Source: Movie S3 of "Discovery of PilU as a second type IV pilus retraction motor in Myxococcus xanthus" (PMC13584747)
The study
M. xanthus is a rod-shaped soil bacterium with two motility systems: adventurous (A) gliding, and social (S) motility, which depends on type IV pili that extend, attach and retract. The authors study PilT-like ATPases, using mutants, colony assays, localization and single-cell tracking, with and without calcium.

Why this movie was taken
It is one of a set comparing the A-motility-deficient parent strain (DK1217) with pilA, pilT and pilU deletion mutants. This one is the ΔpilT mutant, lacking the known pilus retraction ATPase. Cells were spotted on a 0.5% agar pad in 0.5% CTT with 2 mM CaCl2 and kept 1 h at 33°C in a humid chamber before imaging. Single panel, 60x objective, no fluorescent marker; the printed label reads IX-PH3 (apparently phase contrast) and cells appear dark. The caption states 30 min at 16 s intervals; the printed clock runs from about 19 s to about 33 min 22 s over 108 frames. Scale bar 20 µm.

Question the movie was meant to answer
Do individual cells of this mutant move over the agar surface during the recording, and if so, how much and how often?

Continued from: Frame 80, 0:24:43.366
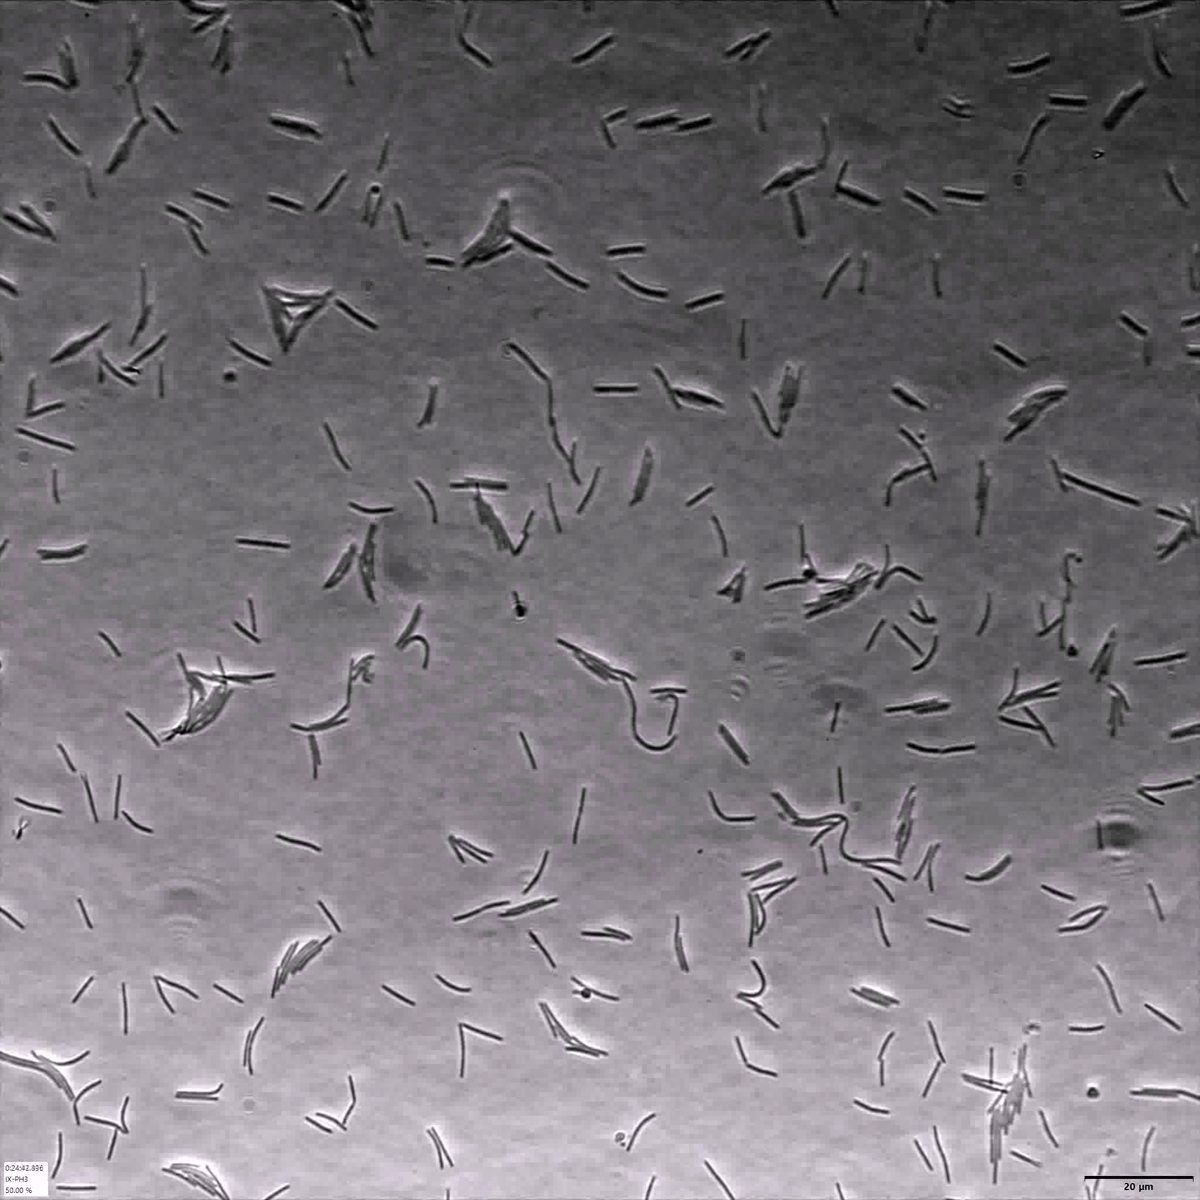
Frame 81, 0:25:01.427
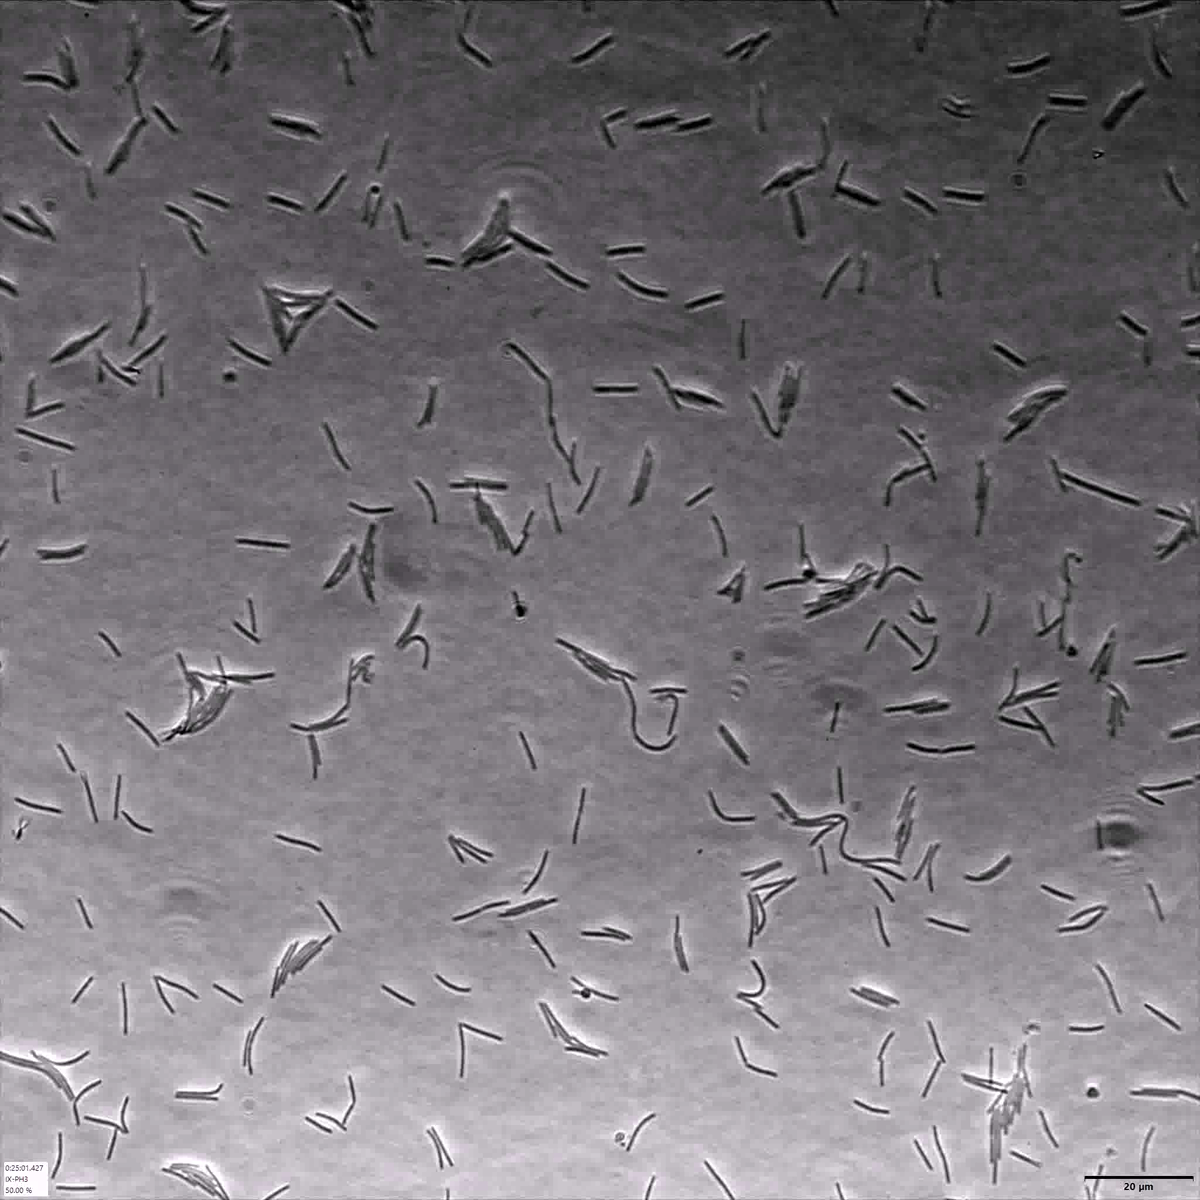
The ΔpilT cells show no visible movement over this 18 s step: lone rods, the V-shaped pairs and the fan-like bundles keep their positions, angles and contacts, so neither motility system is producing traction here.

The many isolated rods also bear on the other engine. In other work, *M. xanthus* gliding uses motor complexes along the cell body and carries single cells a few micrometres per minute without needing neighbours or pili. That these rods have stayed parked for 25 minutes, even well away from any group, fits the presumed A-motility defect and gives no sign of gliding having been restored. Any later run would therefore point more readily to residual pilus retraction than to gliding. The same stillness would be seen in cells short of energy or dead, however, and this recording contains no independent test of viability.

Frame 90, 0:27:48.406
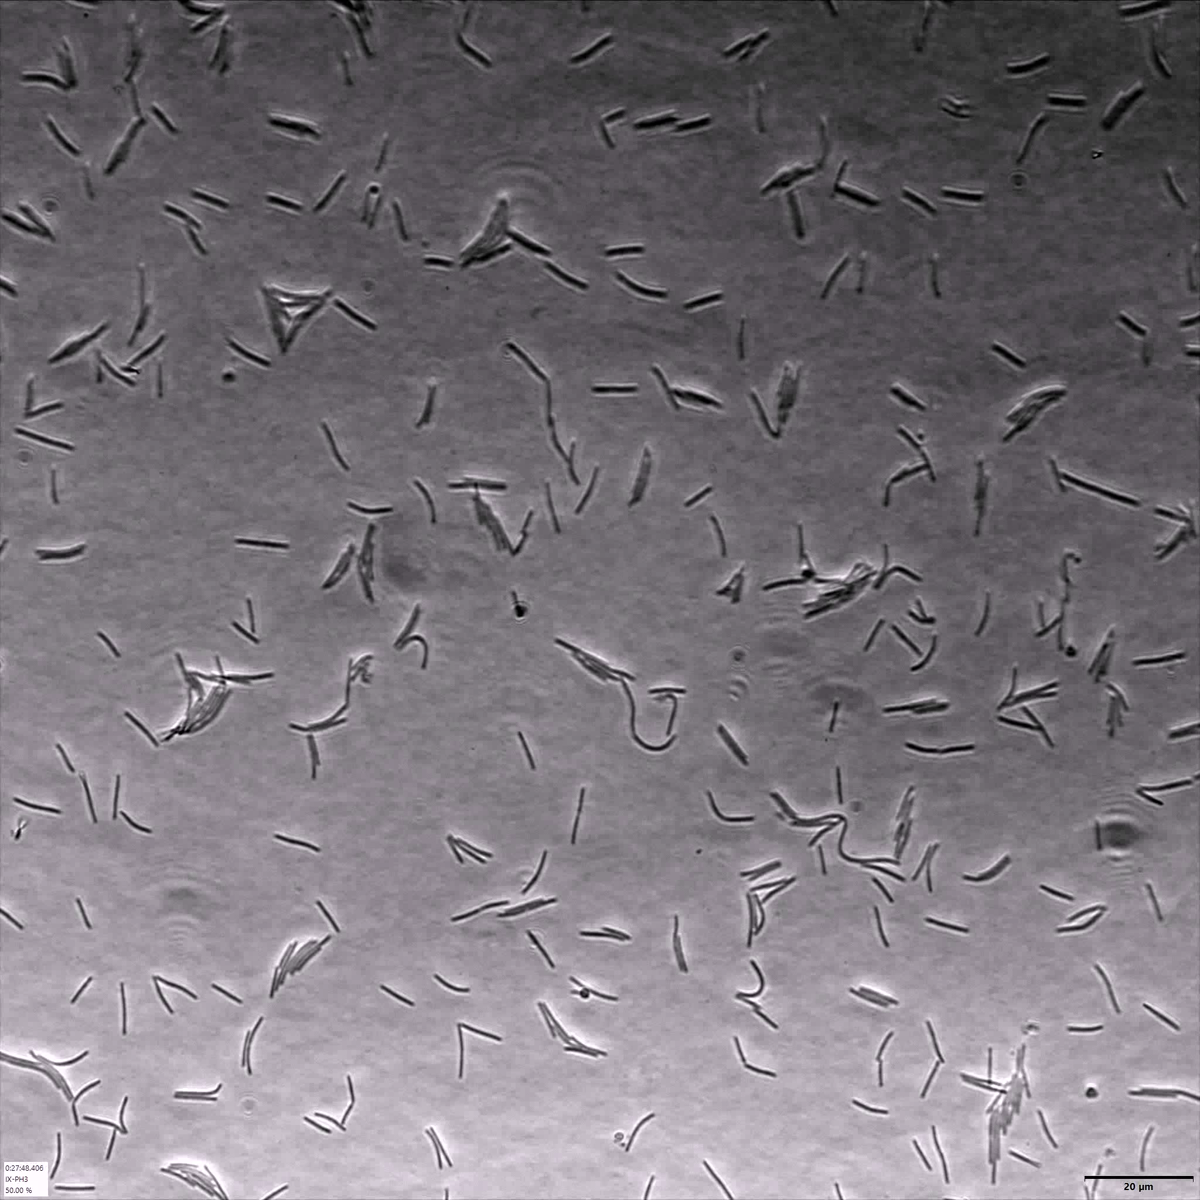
The ΔpilT cells still make no visible headway over another 2 min 47 s, so there is no sign of pilus-driven traction even this late. Single rods, end-to-end pairs and the bundles with ragged ends keep their spacing and bends, apart from a shared drift of a few tenths of a micrometre.

Pili can be sheared off during handling, but these cells have had nearly 90 minutes on the pad, probably enough to grow new ones. A shortage of anchor sites is also an unlikely cause: in other work, *M. xanthus* lacking PilT still makes the surface polysaccharide that pili grip, whereas cells lacking pilin make much less. If that holds here, the cells probably have fibres and something to grip, but lack effective retraction. The same sticky polysaccharide may help hold them to the agar, though neither it nor the pili can be seen here.

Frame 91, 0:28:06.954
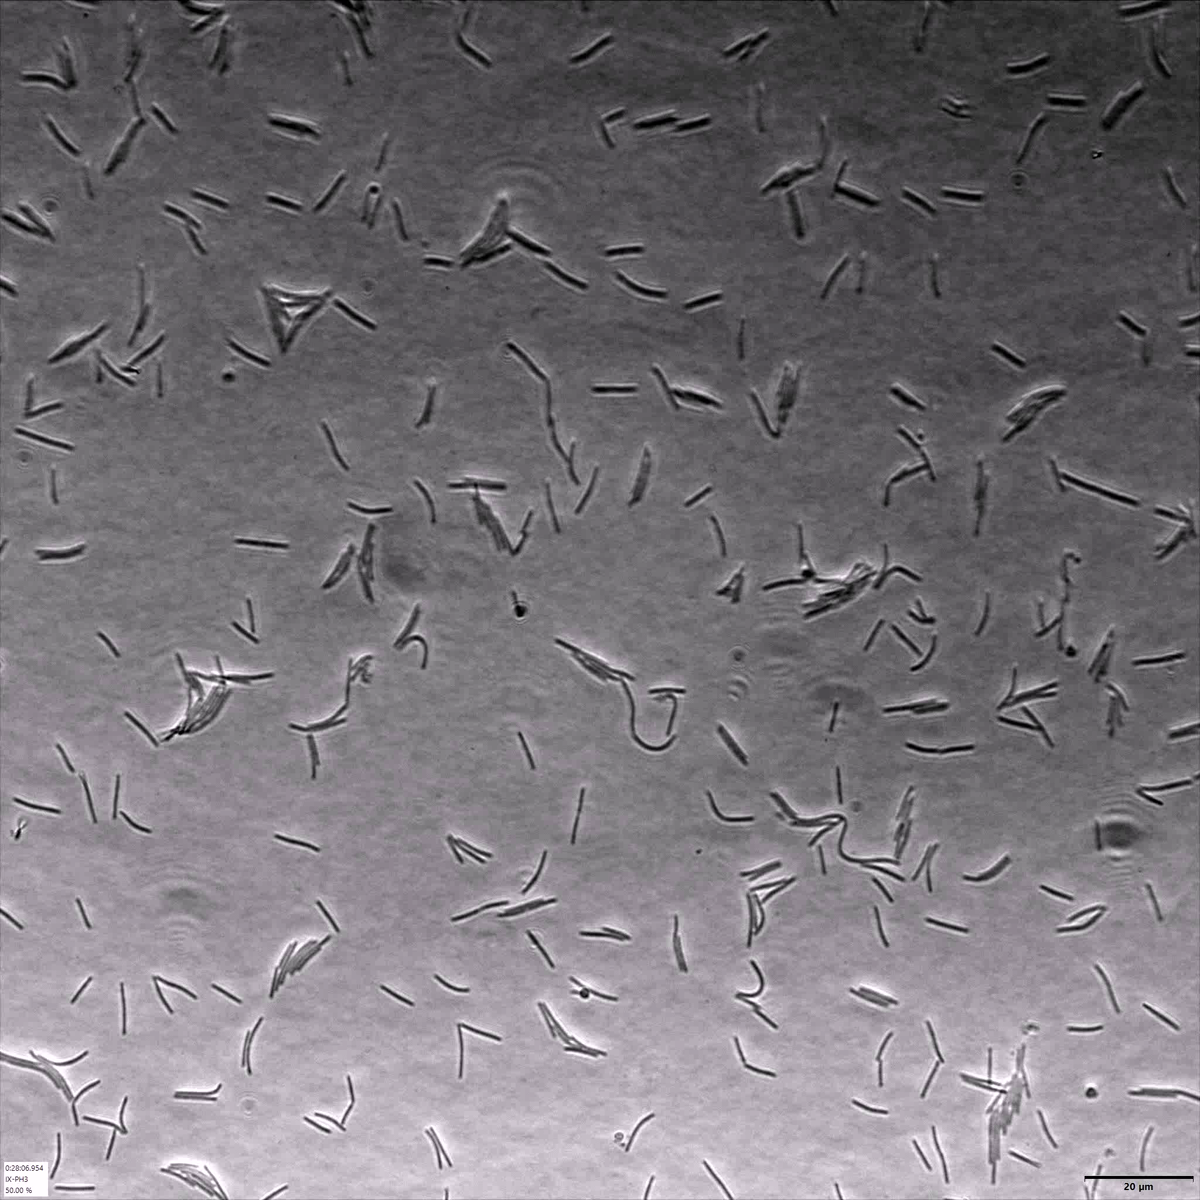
The ΔpilT cells show no visible movement across this 18.5 s step. Lone rods, V-shaped pairs, the splayed bundles and the hooked chain keep their positions, bends and contacts, so no residual motor is pulling hard enough to move a cell body.

Earlier notes used *Vibrio* as the example of retraction without PilT, but *M. xanthus* itself is relevant: in other work, laser-tweezer measurements found that its pili could still retract occasionally without PilT, much less often and with lower force. Pulls of that kind could happen here unseen. An isolated tug has to overcome the hold along a whole cell, and rare pulls are unlikely to coincide or follow one another closely enough to sustain a run. That would probably leave the cells parked even if retraction is not completely lost, although stillness alone cannot distinguish rare weak pulls from none.

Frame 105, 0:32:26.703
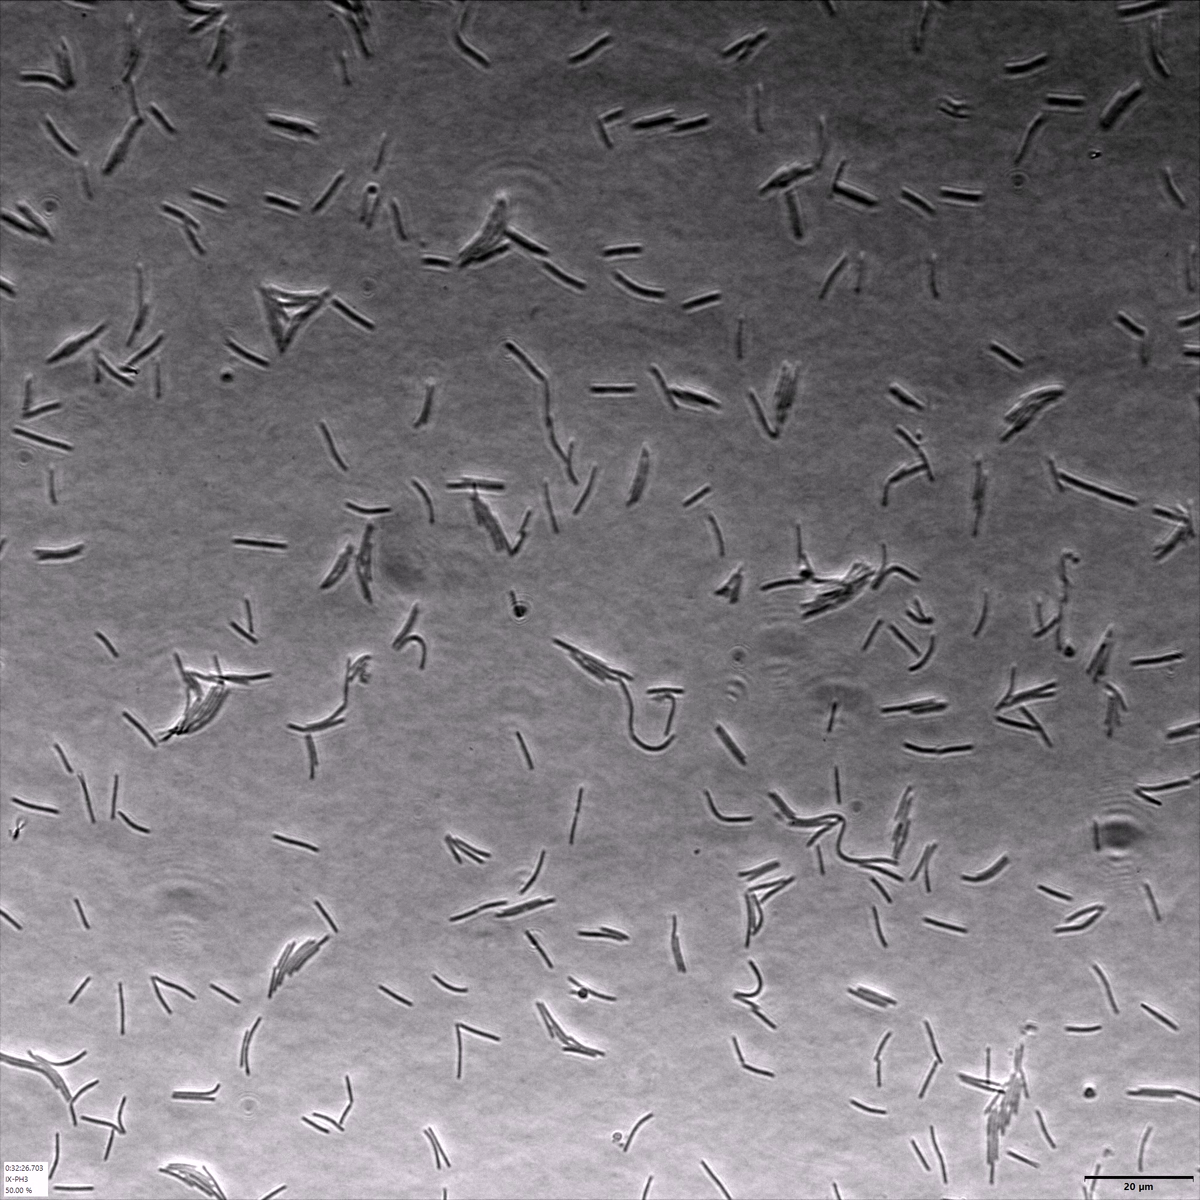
The ΔpilT cells show no clear travel of their own over another 4 min 20 s. Lone rods, V-shaped pairs and the crescent-shaped bundle with its crossing cells keep their bends and contacts, and neighbouring cells share a drift of about 0.3 µm. With the recording nearly over, no sustained run has been seen. Among more than a hundred cells or groups, that suggests fewer than a few percent start one in half an hour.

The rods also stay phase-dark and intact, with no visible rounding or ghosts forming, so widespread lysis is not the cause; the dark spots that seem to slide past a few rods are fixed in the optics. Isolated rods have meanwhile lengthened gradually by about 0.2 µm, some 3% since the start. This is close to the limit of measurement, but it suggests slow growth, so these cells are probably alive rather than dead. At a doubling time of 4–5 h they should have gained roughly 0.5 µm, so their metabolism may be sluggish and an energy shortage remains possible.

Effective propulsion is therefore absent under these conditions with 2 mM calcium, most simply because retraction is lost or too weak. The parent moves readily in its companion recording whereas ΔpilA is as still as this strain, which points to a missing pilus function rather than an unsuitable pad.

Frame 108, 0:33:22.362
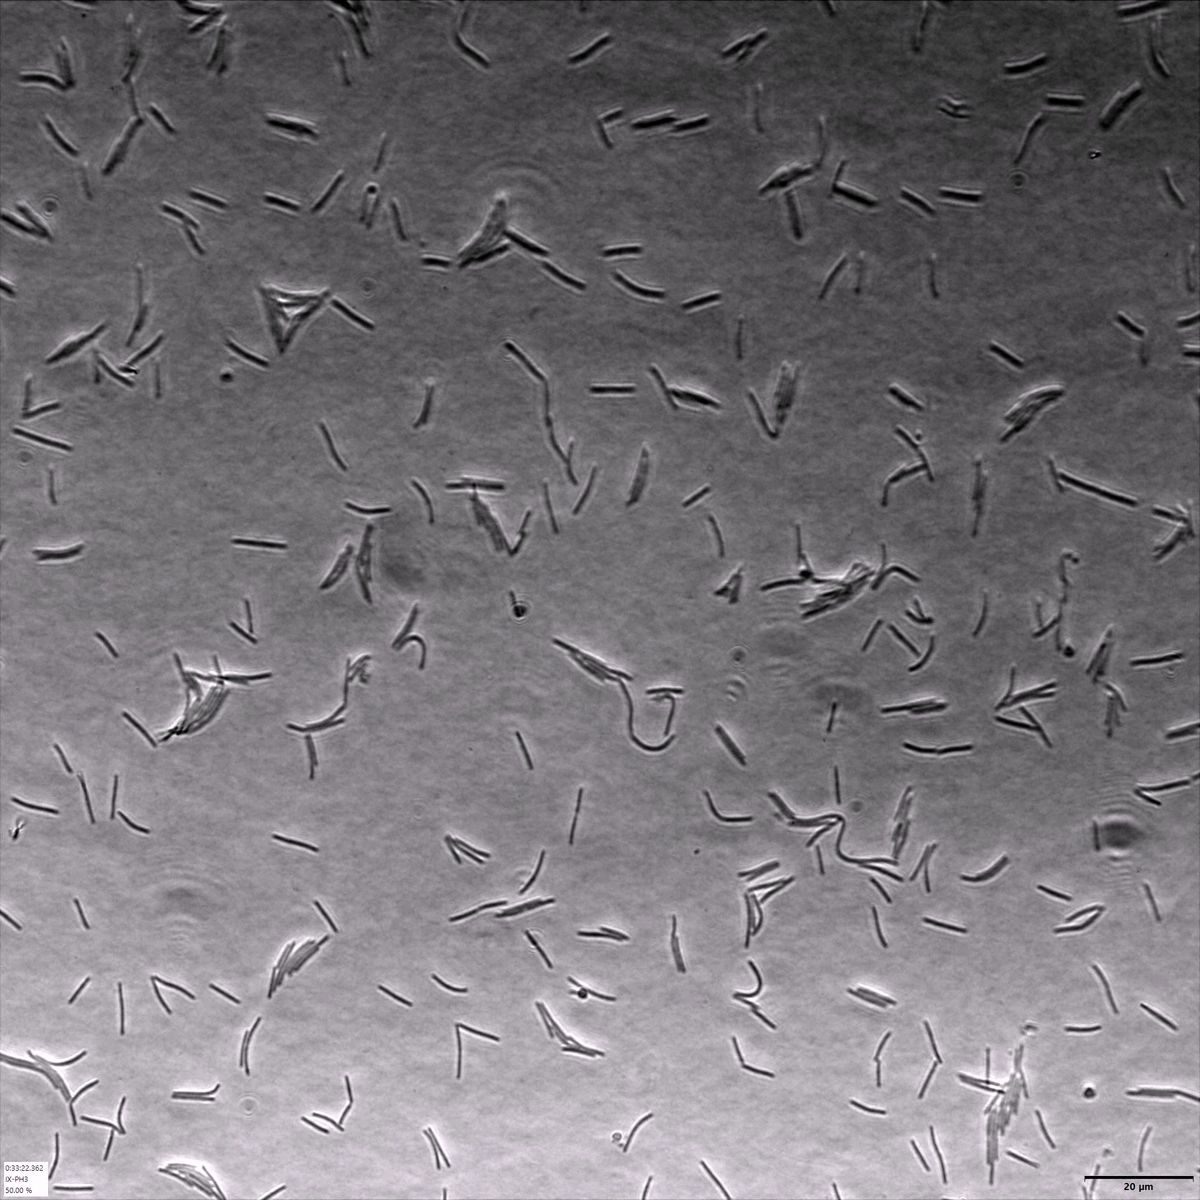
The ΔpilT cells end the recording where they began, with no self-propelled travel over these last 56 s. Lone rods, V-shaped pairs and the hooked chain keep their positions and bends. For the movie's question, no cell makes a run: beyond the drift they share with the field, cells have shifted over 33 min by a median of about 0.05 µm. The clearest exception, one lone rod, has crept about 0.4 µm along its axis while also lengthening, so growth from a partly held cell could explain much of that slip without any pilus pulling.

If PilU is intact here, it evidently does not substitute for PilT in moving cells. In *Vibrio cholerae* and *Acinetobacter*, PilU supports retraction only when PilT protein is present, even a catalytically inactive form (PMC6821130). If *M. xanthus* PilU has a similar dependence, deleting PilT would disable both motors' contribution at once. That is a guess, which the pilU mutant and localization data could help test. This result applies to 0.5% agar with 2 mM calcium, and other surfaces might allow weaker pulling to show.

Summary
In *M. xanthus* S-motility, PilB extends a polar pilus, its tip grips the substrate or a neighbour, and PilT-powered retraction pulls the cell forward. This ΔpilT mutant lacks that known retraction motor, and the parent's A-motility defect should remove gliding.

From 0:19 to 33:22 the cells stayed parked. Between 0:19 and 9:34 lone rods and groups barely changed place. After that the whole field drifted together, reaching roughly 2 µm by 33:22. Cells kept their positions relative to each other, so the pad or stage carried them. The triangular group, V-shaped pairs, splayed bundles and hooked chain kept their shapes throughout. Isolated rods probably lengthened slightly, by about 0.2 µm.

Lost or ineffective retraction, combined with adhesion or the thin liquid film on the agar, is the likely cause. In the companion recordings with calcium, many parent cells travel micrometres within about a minute, whereas ΔpilA cells are as still as these; unretracted pili are therefore probably not needed to hold cells down. In other work, rare and weak PilT-independent retractions occur in *M. xanthus*. Such pulls could happen here without moving a cell. Pili and energy state cannot be seen.

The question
No individual cell made a detectable self-propelled run, so the observed frequency is zero. After shared drift is set aside, net displacement over 33 min has a median of about 0.05 µm; the clearest outlier is one lone rod that crept about 0.4 µm while lengthening. With more than a hundred cells or groups tracked through the recording, sustained runs probably occur in fewer than a few percent per half hour. Brief excursions that fully returned between frames, or slips of about a tenth of a micrometre, could be missed.

The movie answers the question clearly for sustained movement in this field. The moving parent shows that such pads permit travel, which ties the stillness to loss of PilT, though not to a particular step. The ΔpilT recording without calcium is equally still, so 2 mM calcium neither rescues nor blocks visible movement of this mutant.

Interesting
1. Strongly bent cells and the hooked chain keep their curvature for 33 min. Adhesion or film forces along the body probably hold them, beyond any polar tether; the equal stillness of ΔpilA supports this. Moderately sure, because curved walls could look the same. Add liquid or detach cells and watch for straightening, then compare with polysaccharide-deficient strains.

2. Bundles, pole-to-pole V pairs and the triangle neither tighten nor separate. Contacts may be fixed at settling or division, with too little pulling to rearrange them. Sure about the lack of rearrangement, unsure about its origin. Film cells from spotting onward with labelled pili and polysaccharide.

3. Rods range from about 5 to 14 µm, some with a bend near the middle, and none visibly separates. Isolated rods gain about 3% in length over 33 min, less than the roughly 8% expected for a 4–5 h doubling time, so the cells are probably alive but growing slowly. Low to moderate confidence, since the gain is only about twice the measurement bias seen in ΔpilA. Use membrane dye, a viability stain and several hours of length tracking.

